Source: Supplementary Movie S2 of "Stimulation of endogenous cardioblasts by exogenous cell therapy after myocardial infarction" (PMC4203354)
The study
In Myh6-MerCreMer/ZEG mice, 4OH-tamoxifen permanently switches cells with active αMHC (heart muscle) promoter from lacZ to GFP. The authors gave it daily after infarction or sham surgery, digested the hearts about ten days later, filtered out the mature cardiomyocytes and studied the small GFP+ cells that remained.

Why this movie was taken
It belongs to the basic description of the GFP+ cells. The cardiomyocyte-depleted mixture was plated on fibronectin-coated glass-bottom dishes without sorting, in serum medium with bFGF and no cardiac differentiation medium, and filmed after 1 day. The frames are a single greyscale view, apparently bright field, so GFP is not visible; GFP and merged stills are in Fig 2A, right. No label marks the GFP+ cell; it is probably the round, dark-edged one near the centre, but this is not certain. Surgery group, frame interval and movie scale are not stated.

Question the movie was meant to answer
What, if any, spontaneous mechanical activity does a GFP+ cell show in early culture?

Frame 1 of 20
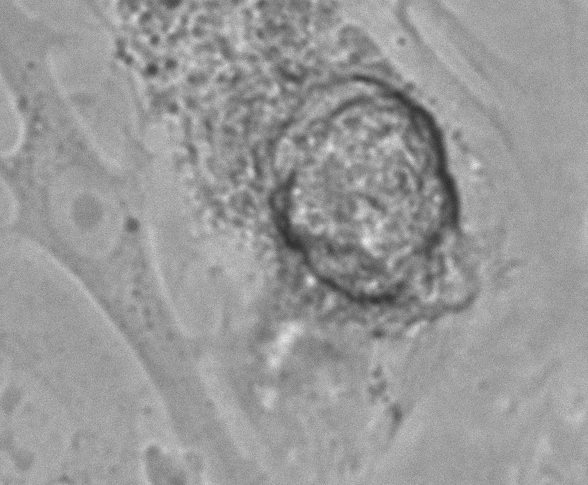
The culture mixes small heart cells left after the mature cardiomyocytes were filtered out, and the probable GFP+ cell is the rounded one at the centre, although brightfield cannot show its lineage mark. That mark reports only that the αMHC promoter was active during tamoxifen dosing; it does not prove the cell has working contractile machinery now. In cardiomyocytes generally, a membrane depolarisation opens L-type calcium channels, the sarcoplasmic reticulum releases more calcium, and myosin pulls on actin until calcium is pumped away and the cell relaxes. Immature or isolated myocytes can start this cycle themselves, and the movie asks whether this cell does.

The cell is still compact and thick one day after plating, with a strongly refracting edge around densely granular cytoplasm and no visible striations, so any myofibrils are either sparse, disordered or unresolved here. A thin, ruffled margin projects from one side, perhaps a bleb or the beginning of spreading on fibronectin. Its neighbours are flat and well spread, probably fibroblasts or other stromal cells; one shows a clear oval nucleus with a prominent nucleolus. A heavily granular cell or cell remnant abuts the round cell and could be pulled passively by it. A single frame cannot tell whether the cell is resting or contracting.

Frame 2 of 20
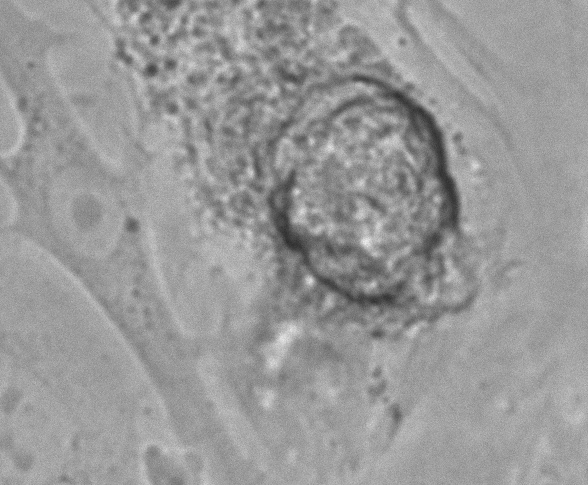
The probable GFP+ cell is nearly at rest over this interval, with at most a faint lean of its lower side. The thin cytoplasm and bright patch below it move away from the ruffled margin by about half a percent of the cell's width, and the cell's lower edge goes about half as far. The upper body, the abutting granular cell and the stromal neighbours keep their places relative to one another, so neither drift of the field nor a pull from those neighbours explains the lean.

So small a shift could be the start of a pull, non-muscle actomyosin adjusting the attachments, or ordinary wavering of thin cytoplasm. Most of the cell is as expected of a myocyte between beats, with cytosolic calcium low and few myosin heads on actin, but also of a cell that cannot contract. The frame interval is unknown, so the pair may also miss a beat. A real twitch should move edge and granules together and then return them.

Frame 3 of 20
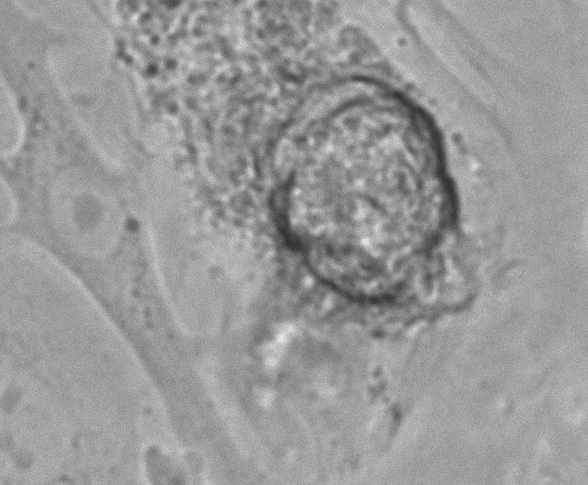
The probable GFP+ cell and the thin cytoplasm beneath it give an abrupt, twitch-like jolt, the clearest movement so far. The thin layer below the cell, carrying the bright patch, swings away from the ruffled margin by about 1% of the cell's width. The lower edge, the short dark streak and the flank beside the granular neighbour follow by a quarter to a half as much. The top of the cell moves least, and the granular and stromal neighbours stay still, so drift cannot account for it; their unchanged sharpness also argues against refocusing.

A coordinated shift of edge and granules completed between two frames suits calcium-triggered shortening in one group of myofibrils better than random ruffling. With the interval unknown, a pulse of non-muscle actomyosin is still possible. Because the thin layer travels farther than the thick body, the force may arise in a spread foot of this cell, or in a contractile cell lying under it that drags it along. The jolt must reverse to count as a beat.

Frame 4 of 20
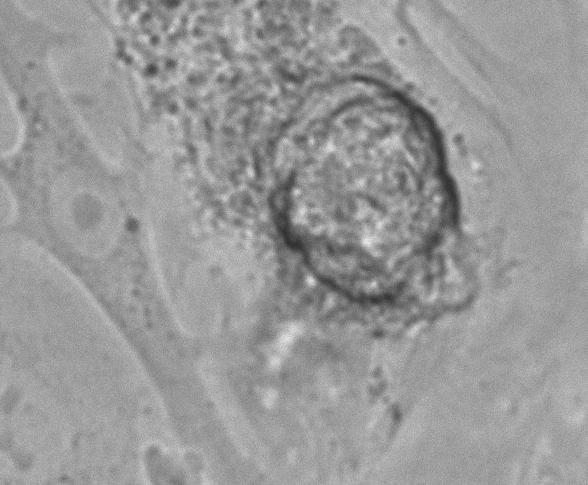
The probable GFP+ cell recovers at once from the jolt: the thin cytoplasm and bright patch below it spring back toward the ruffled margin by about 2% of the cell's width, slightly beyond their starting place. The lower edge, inner granules and short streak return in the same direction by about 0.6%. The granular and stromal neighbours again stay still. This is therefore the release phase, and the pull itself came in the frame before.

Displacement and recovery within successive frames make a brief spontaneous contraction the likeliest reading. In a myocyte, calcium would now be pumped away, myosin would let go of actin, and stretched attachments and internal elastic elements would carry the cell back; the small overshoot suits such recoil. The movie does not report calcium or sarcomeres, and a fast pulse of non-muscle actomyosin would reverse too. It is also still unclear whether the round cell or the thin layer beneath it generates the force.

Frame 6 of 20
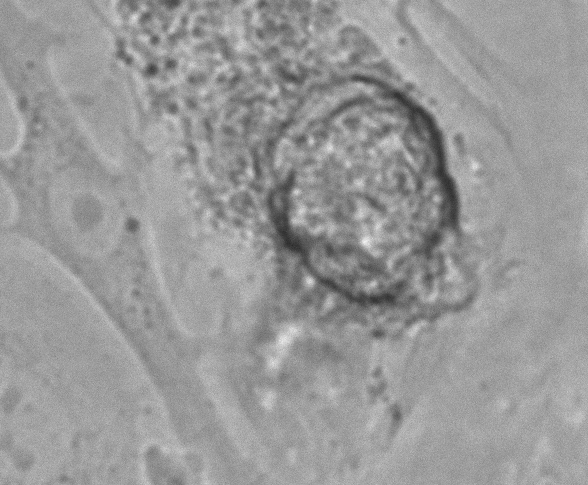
The probable GFP+ cell moves again, this time as a body. After a quiet frame, the flank facing the granular neighbour shifts outward by about half a percent of the cell's width, carrying the granules and short streak with it. The opposite flank follows inward by somewhat less, and the folded margin lifts toward the cell body. The bright patch below only settles back from its overshoot, and the granular neighbour's interior does not move, so the whole field has not shifted.

Both flanks move the same way, so this is mainly a rock or pivot with little measurable shortening. Contraction on one side, or of an attachment under the cell, could tip a thick, round body in this way. The earlier jolt was greatest in the thin cytoplasm, so a second myofibril group or another phase of a beat may be showing. Non-muscle actomyosin, or something jostling a loosely attached cell, remain possible.

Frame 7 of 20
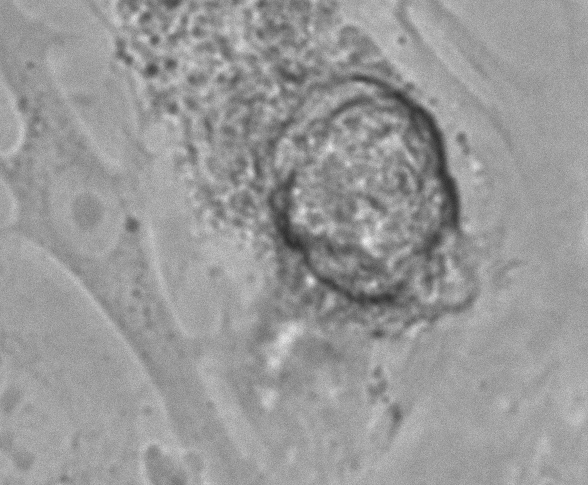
The probable GFP+ cell rocks back to its resting position. The flank facing the granular neighbour withdraws by about half a percent of the cell's width, the granules and short streak return with it, and the folded margin drops back. The granular neighbour again stays still. The body displacement thus lasted no more than about two frame intervals and reversed fully, as a short contraction followed by relaxation and elastic recoil would. Creeping of the cell over fibronectin would have left it displaced. The frames still do not show whether sarcomeres or non-muscle myosin supplied the force.

A pair of small dark particles beside the other flank steps slightly away from the cell, while that flank moves much less. This is probably vesicle movement in the thin neighbouring cytoplasm, or loose material jiggling by Brownian motion, and contraction need not drive it.

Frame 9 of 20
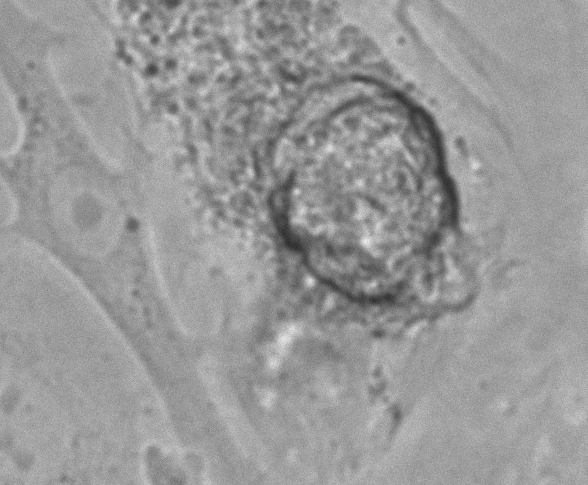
The probable GFP+ cell rocks a second time at the end of this interval. The body is first at rest while the thin cytoplasm below it sways briefly. Then the flank facing the granular neighbour moves outward again, the granules and the opposite flank go the same way, and the folded margin lifts. The direction and pattern match the previous body movement at roughly two-thirds of its size, about 0.3% of the cell's width, and the granular neighbour does not move.

Repetition of the same pattern after a rest favours a recurring internal contraction over a chance jostle. A patch of partly ordered myofibrils driven by spontaneous calcium release could do this, though so could pulses of cortical actomyosin, and two events do not establish a rhythm. The body tips more than it shortens.

The dark particle pair has drifted along the other flank, farther than the flank itself moves, which supports independent vesicle or Brownian motion.

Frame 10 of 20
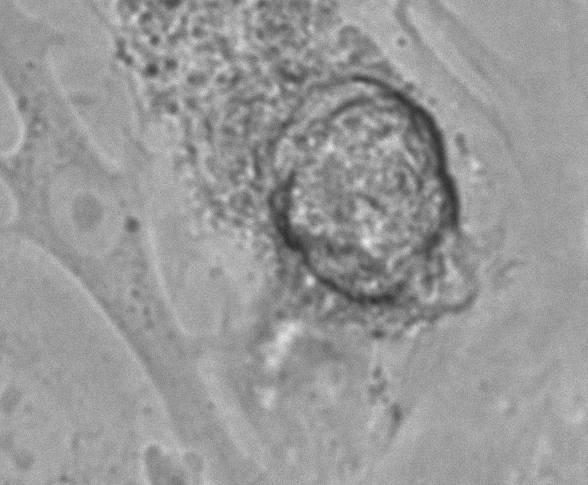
The probable GFP+ cell returns from its second rock. The flank facing the granular neighbour pulls back by about a quarter of a percent of the cell's width, with the granules, the opposite flank and the folded margin returning together. This completes another displacement and recovery, which a lasting adjustment of cortical tension would not give, and it strengthens the case for short, repeated contractions.

As the body relaxes, the thin cytoplasm below is drawn toward it: the bright patch moves up by about 0.7% of the cell's width. Thick and thin regions therefore do not move in step. Different groups of myofibrils could be active at slightly different times, as when calcium release spreads unevenly through a poorly coupled myocyte, or the thin layer could belong to another cell with its own tension. The movie cannot separate these.

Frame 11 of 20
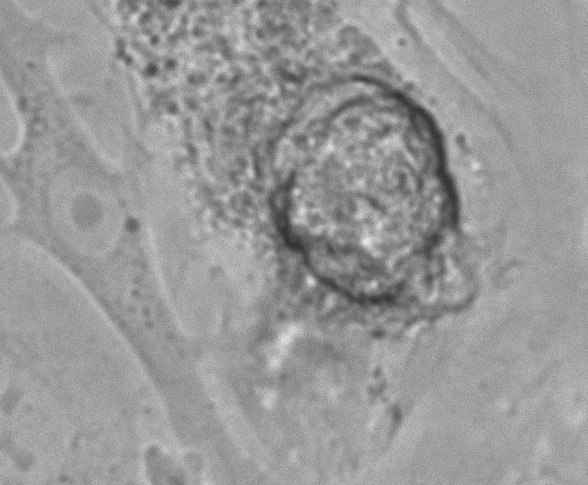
The thin cytoplasm below the probable GFP+ cell relaxes in this interval while the cell body stays near rest. The bright patch moves away from the body and toward the ruffled margin by about 1% of the cell's width, undoing the small draw-in of the frame before. The cell's lower edge follows toward the margin by about 0.3%, but the central granules and flanks hardly change, and the granular neighbour stays still.

The shared direction of patch and lower edge shows that they are mechanically coupled, so the patch is unlikely to be ruffling quite independently. The movement ends close to the usual resting arrangement and is best read as a release. Falling sarcomeric tension and slackening non-muscle actomyosin would both produce it, and nothing here separates them.

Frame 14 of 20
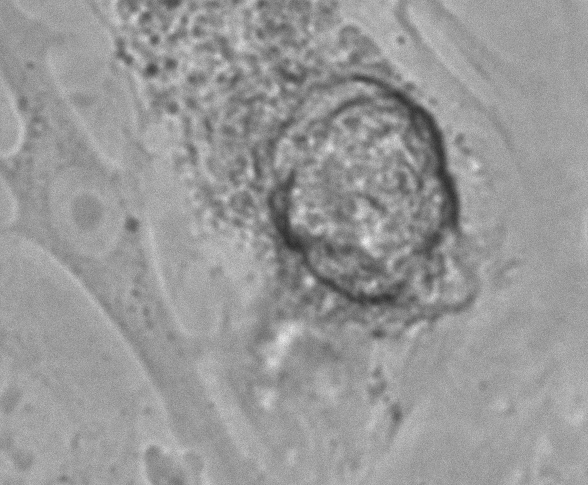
The probable GFP+ cell rests at first and then appears to repeat its earliest jolt more weakly. By the last frame the thin cytoplasm and bright patch below swing away from the ruffled margin. The lower body and the flank facing the granular neighbour shift the same way, while the top moves least. The pattern closely resembles the first jolt at about a third of its size, some 0.4% of the cell's width at the patch, and the granular neighbour stays still.

Recurrence of the same spatial pattern suggests that the same contractile region has acted again. The smaller displacement could mean a weaker contraction, or that the frame caught only part of a beat, because the interval is unknown. Myofibrils in the lower part of the cell, or a contractile layer beneath it, are good candidates; non-muscle actomyosin is not excluded.

The dark particle pair has rotated slightly beside the other flank, consistent with independent vesicle or Brownian motion.

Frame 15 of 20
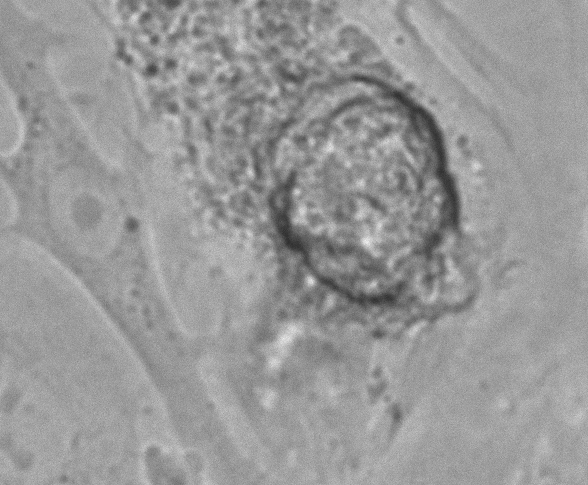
The probable GFP+ cell releases the weak jolt. The bright patch and thin cytoplasm below move back toward the ruffled margin by about 0.7% of the cell's width, and the lower edge and the flank facing the granular neighbour return with them by about half as much. The neighbours stay still, and the cell ends very slightly beyond its resting place, as it did after the first jolt.

Movement toward the margin is thus the recovery, and the preceding swing away from it is the pull. A reversible cycle with the same two directions suits repeated, local contraction and elastic recoil better than random ruffling. Weak shortening of a few poorly aligned myofibrils remains the leading guess, with non-muscle actomyosin possible, and the unknown frame interval hides any rhythm.

The particles beside the other flank still form a pair, which steps along the cell farther than the adjoining edge moves.

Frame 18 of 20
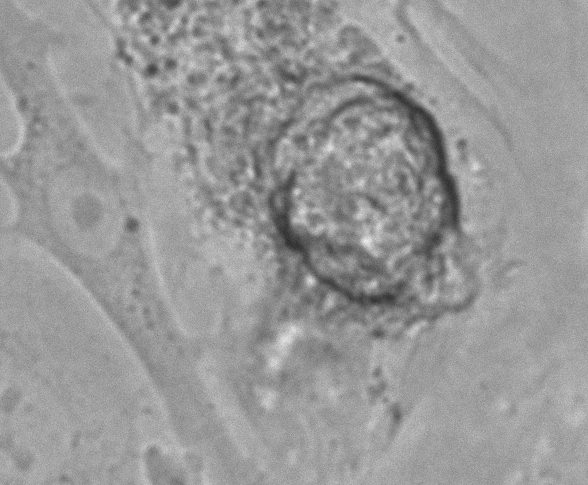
The probable GFP+ cell stays near rest through this interval, with no repeat of the body rock or the jolt. The outline, granules and short streak waver by only about 0.2% of the cell's width, and the granular neighbour is not tugged. The thin cytoplasm below is livelier: the bright patch moves slightly away from the ruffled margin and then back toward it, by about half a percent of the cell's width.

This small sway without a matching body movement could be slow tension changes in the thin cytoplasm, membrane ruffling, or contraction too weak to move the thick body. It should not be counted as another beat. A pause after earlier movements suits a myocyte with infrequent or irregular calcium release, although beats between frames would also go unseen.

The particle pair beside the other flank rotates and creeps along it while the edge wavers much less, as expected of independent vesicle or Brownian motion.

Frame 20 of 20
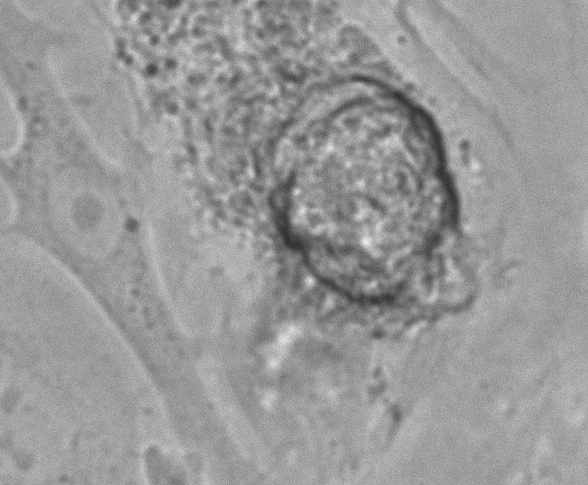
The probable GFP+ cell ends the movie near rest. Its edge, granules, streak and folded margin move by no more than about 0.2% of the cell's width, and the granular neighbour is still. The bright patch in the thin cytoplasm below shifts away from the ruffled margin by about half a percent, but the body does not follow as it did in the clearer movements.

Across these frames the compact cell makes brief displacements that recover: a jolt of its lower side and the thin cytoplasm at frame 3, body rocks at frames 6 and 9, and a weak jolt at frame 14. Spontaneous contraction is the likeliest explanation, although the body tips and shears more than it shortens. The motor, the exact source cell and any rhythm remain unknown. Calcium imaging with faster filming would show whether each movement follows a calcium transient.

The particle pair beside the other flank moves slightly farther from the cell, consistent with independent motion.

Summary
The probable GFP+ cell sits rounded among flat, probably stromal cells one day after plating. In working cardiomyocytes generally, depolarisation admits calcium, the sarcoplasmic reticulum releases more, and myosin shortens the sarcomeres until calcium is cleared. Large, even shortening depends on aligned myofibrils; no striations are resolved here.

Through frames 1–20 (real times unknown), the cell rests most of the time but makes brief displacements that recover. At frame 3 the thin cytoplasm below it swings away from the folded margin by about 1% of the cell's width, and the lower body follows; both spring back at frame 4 with a small overshoot. At frame 6 the whole body rocks toward the granular neighbour by up to half a percent and returns at frame 7. Frame 9 repeats that rock at about two-thirds size and recovers by frame 10. Frame 14 repeats the first jolt at about a third of its size and releases at frame 15. From frame 16 the body stays near rest, while the thin cytoplasm still sways slightly. The neighbours and the sharpness of the image stay steady throughout, so drift and refocusing are poor explanations.

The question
The movie shows brief, spontaneous, reversible movements of the cell and its attachments, most likely small local contractions: one clear jolt (frames 3–4), two body rocks (frames 6–7 and 9–10) and one weak jolt (frames 14–15). The body tips and shears more than it shortens, so this is no strong, even, whole-cell beat. Another cell in the paper's companion movie likewise makes one abrupt, single-frame displacement and recovers. The frames do not establish a rhythm or rate, because the interval is unknown and beats may fall between frames. They do not report calcium or sarcomeres, so fast non-muscle actomyosin, or passive jostling for the rocks, is not excluded. Brightfield does not confirm that this is the GFP+ cell, and the mark reports past αMHC promoter activity. Spontaneously beating cells are known from cardiomyocyte-removed fractions of mouse hearts, there after about three days in culture (PMC5264617).

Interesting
1. Two movement patterns appear: a jolt strongest in the thin cytoplasm (frames 3 and 14) and a rock of the thick body (frames 6 and 9). I am fairly sure of the difference, unsure of the cause: separate myofibril groups, different phases of one beat, or a second contractile cell underneath. Test: fast calcium and GFP imaging, then staining for α-actinin and troponin T in the same cell.

2. The thin cytoplasm moves farther than the thick body, which could mean that force acts through adhesions or arises in a spread foot. Confidence is moderate. Test: traction force microscopy with calcium imaging, comparing blebbistatin, which blocks both myosins, with mavacamten, which favours cardiac myosin.

3. The dark particle pair beside one flank rotates and drifts along the cell, by several percent of its width over the movie, out of step with the jolts and rocks. I am fairly sure it moves independently; whether it is vesicle transport, Brownian motion or loose debris is unclear. Test: fast tracking with a membrane or lysosome dye, with and without nocodazole.

